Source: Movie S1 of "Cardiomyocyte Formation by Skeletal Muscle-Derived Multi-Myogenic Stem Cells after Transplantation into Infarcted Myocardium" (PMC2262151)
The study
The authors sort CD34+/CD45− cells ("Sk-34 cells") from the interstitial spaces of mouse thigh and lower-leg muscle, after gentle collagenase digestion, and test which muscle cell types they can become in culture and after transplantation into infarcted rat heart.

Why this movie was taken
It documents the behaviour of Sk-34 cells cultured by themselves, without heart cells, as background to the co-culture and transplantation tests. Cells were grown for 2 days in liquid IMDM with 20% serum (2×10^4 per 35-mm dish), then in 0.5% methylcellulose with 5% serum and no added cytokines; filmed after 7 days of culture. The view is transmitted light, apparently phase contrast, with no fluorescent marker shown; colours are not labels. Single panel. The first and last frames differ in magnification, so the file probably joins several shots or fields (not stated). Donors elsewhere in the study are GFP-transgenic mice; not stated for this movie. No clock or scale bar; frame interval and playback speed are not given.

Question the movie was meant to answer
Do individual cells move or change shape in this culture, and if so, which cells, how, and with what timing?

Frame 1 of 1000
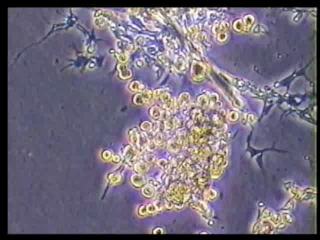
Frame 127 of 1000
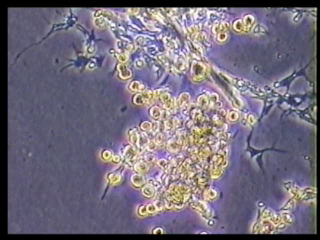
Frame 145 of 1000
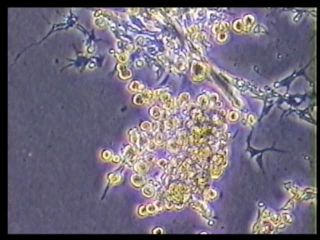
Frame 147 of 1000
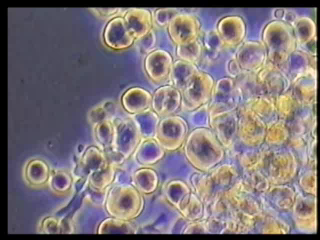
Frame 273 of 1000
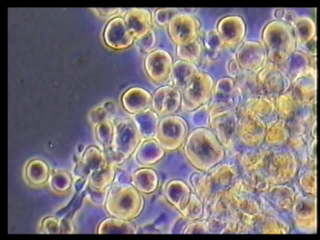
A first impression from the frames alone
Contraction appears in round cells with little visible attachment, not in the myotube-like bodies; the beating cells could be myoballs or cardiomyocyte-like cells. Seen: repeated, reversible shortening in several round cells in all three views, while the thick elongated bodies keep their length during the one view that includes them (frames 1-145). Established: skeletal myotubes can twitch without nerves, and poorly anchored ones can round up into spherical multinucleate 'myoballs'; cardiomyocyte-like cells can also beat while round. Inference: several large, granular or compartmented round cells might be fused skeletal cells that never spread in methylcellulose, so spontaneous beating alone does not favour a cardiac identity. The elongated bodies may be too firmly anchored, too immature or filmed too briefly to show a twitch.

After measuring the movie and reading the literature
A few round muscle-derived cells beat; identity unknown
In one colony grown from muscle stem cells, about four or five of 26 round cells twitch on their own schedules and tug some neighbours, while a long muscle-fibre-like body beside them does not twitch in its single short clip; the film cannot say whether the twitching cells are heart-like or skeletal.

The deciding tests for cell identity, counting nuclei and staining the same beating cells for skeletal and cardiac markers, cannot be run on this movie. What can be tested is who moves, when, and how far.

Beating is real but confined to a minority. Of 26 round cells outlined in the middle view, four show large movements on their own schedule, and a fifth beats once outside the windows used. In the close view it is three or four of twelve. These are not independent samples: the three views are nested zooms of one colony. Several other cells seem to beat but are being pulled. One follows the fast cell at zero lag in five of five windows at about half its amplitude, and another follows the compartmented cell. The large cell A and the fast cell do run separately in the close view, but A and the compartmented cell it touches sometimes start within four frames of each other, so coupling there is open. The change in shape is modest, up to 1.9 px at one edge against 0.9 px in a still neighbour. Events near frames 280-295 and 820-850 are focus or light changes.

The contrast with elongated bodies is seen but thin. Neither of two bodies moves in frames 7-145. A single 1% shortening inserted into the main body is recovered in 15 of 15 placements, but a 0.5% one in only 6 of 15. The clip is also short: a window of that length would miss one slow round cell in 60% of placements. Nothing shows these bodies are myotubes. Attachment is an imperfect divider too: the strongest spot in the wide view touches a branched attached cell, and most loosely held cells are still.

On identity, the reader's caution stands: beating alone does not favour a cardiac fate. Myoballs remain possible. The largest granular cell is still, yet the compartmented one beats, so size and texture do not decide. The authors say contracting cells can be mononucleate. Their solo cultures express skeletal genes with cardiac ones except Nkx2-5, and clones turn mainly skeletal. Muscle-derived cells elsewhere beat while carrying markers of both. A mixed or undecided state is my inference at about 55%.

The legend already reports that contracting cells are typically floating or weakly attached. No figure opened, including Fig. S1, shows this culture's movement. New here are only the counts, the tugging and the bound on one body.

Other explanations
(1) Rounded fused skeletal cells (myoballs), about 25%. For: rising skeletal genes in clones; skeletal cells can twitch without nerves (established). Against: the mononucleate statement, which is the authors' word and not shown for these cells; the largest granular cell (1 cell) does not beat on its own, and the one compartmented cell beats slowly. Two cells are weak evidence, and the compartmented cell does beat, as the myoball idea would allow.
(2) Committed cardiomyocytes, about 20%. For: resemblance to Spoc cells, cardiac transcripts, regular runs. Against: no Nkx2-5 in solo culture. Lack of synchrony between loosely touching cells is weak evidence.
(3) Focus drift or passive tugging. Rejected for the fast cell, A, the compartmented cell, 227,28 and 310,212; accepted for cells 15 and 12, for A's motion in the two view 2 windows, and for the all-cell events.
(4) The elongated bodies twitch rarely. Not excluded: 139-frame windows contain no event in 60% of placements for 227,28 and in 95% for A in view 2 (using peak lists that leave out focus events). They may also contract isometrically, shorten less than 1%, or not be myotubes.

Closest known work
Nearest opened: PMC2262151, the source itself. Same movie and same statement about weakly attached contracting cells. Left as new: only counts, timing, the finding that some neighbours are tugged, and a bound on one elongated body.
PMC11942180 (opened): non-adherent mouse muscle cells form aggregates beating by day 8, with myotubes under other conditions. Differs: CD34-negative, added factors, aggregates.
PMC3393685 (opened): muscle-derived cells beat in 3D gel from day 5 and carry both skeletal myosin and cardiac troponin I. Differs: gel tissue, not single round cells.
PMC1074813 (opened): primer on Spoc cells (Winitsky 2005), beating muscle-derived cells without cytokines. Differs: Sca-1-negative cells, claimed cardiac. The Winitsky paper was not read: the id tried (PMC1065267) was not in the open collection. The earlier Sk-34 paper (source ref 17) was also not read.

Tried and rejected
Treating views as replicates (nested). My first reading that every moving cell keeps its own schedule: withdrawn, because cells 12 and 15, and A in part of view 2, follow neighbours. My first statement that 0.5% shortening of the body would be seen: true for three pooled events but a single one is found in only 6 of 15. The three-way regression in a check can leak signal between cells, so the follower test was repeated without it. An automatic onset detector failed on the fast cell and cell 16, so their onsets are not used. Peak lists for weak view 1 cells and 310,212 are too noisy for intervals. Beat rate in Hz (no clock). Counting nuclei from phase-contrast compartments. Searches on myoballs, non-adherent lineages and Sk-34 cells gave no closer paper.

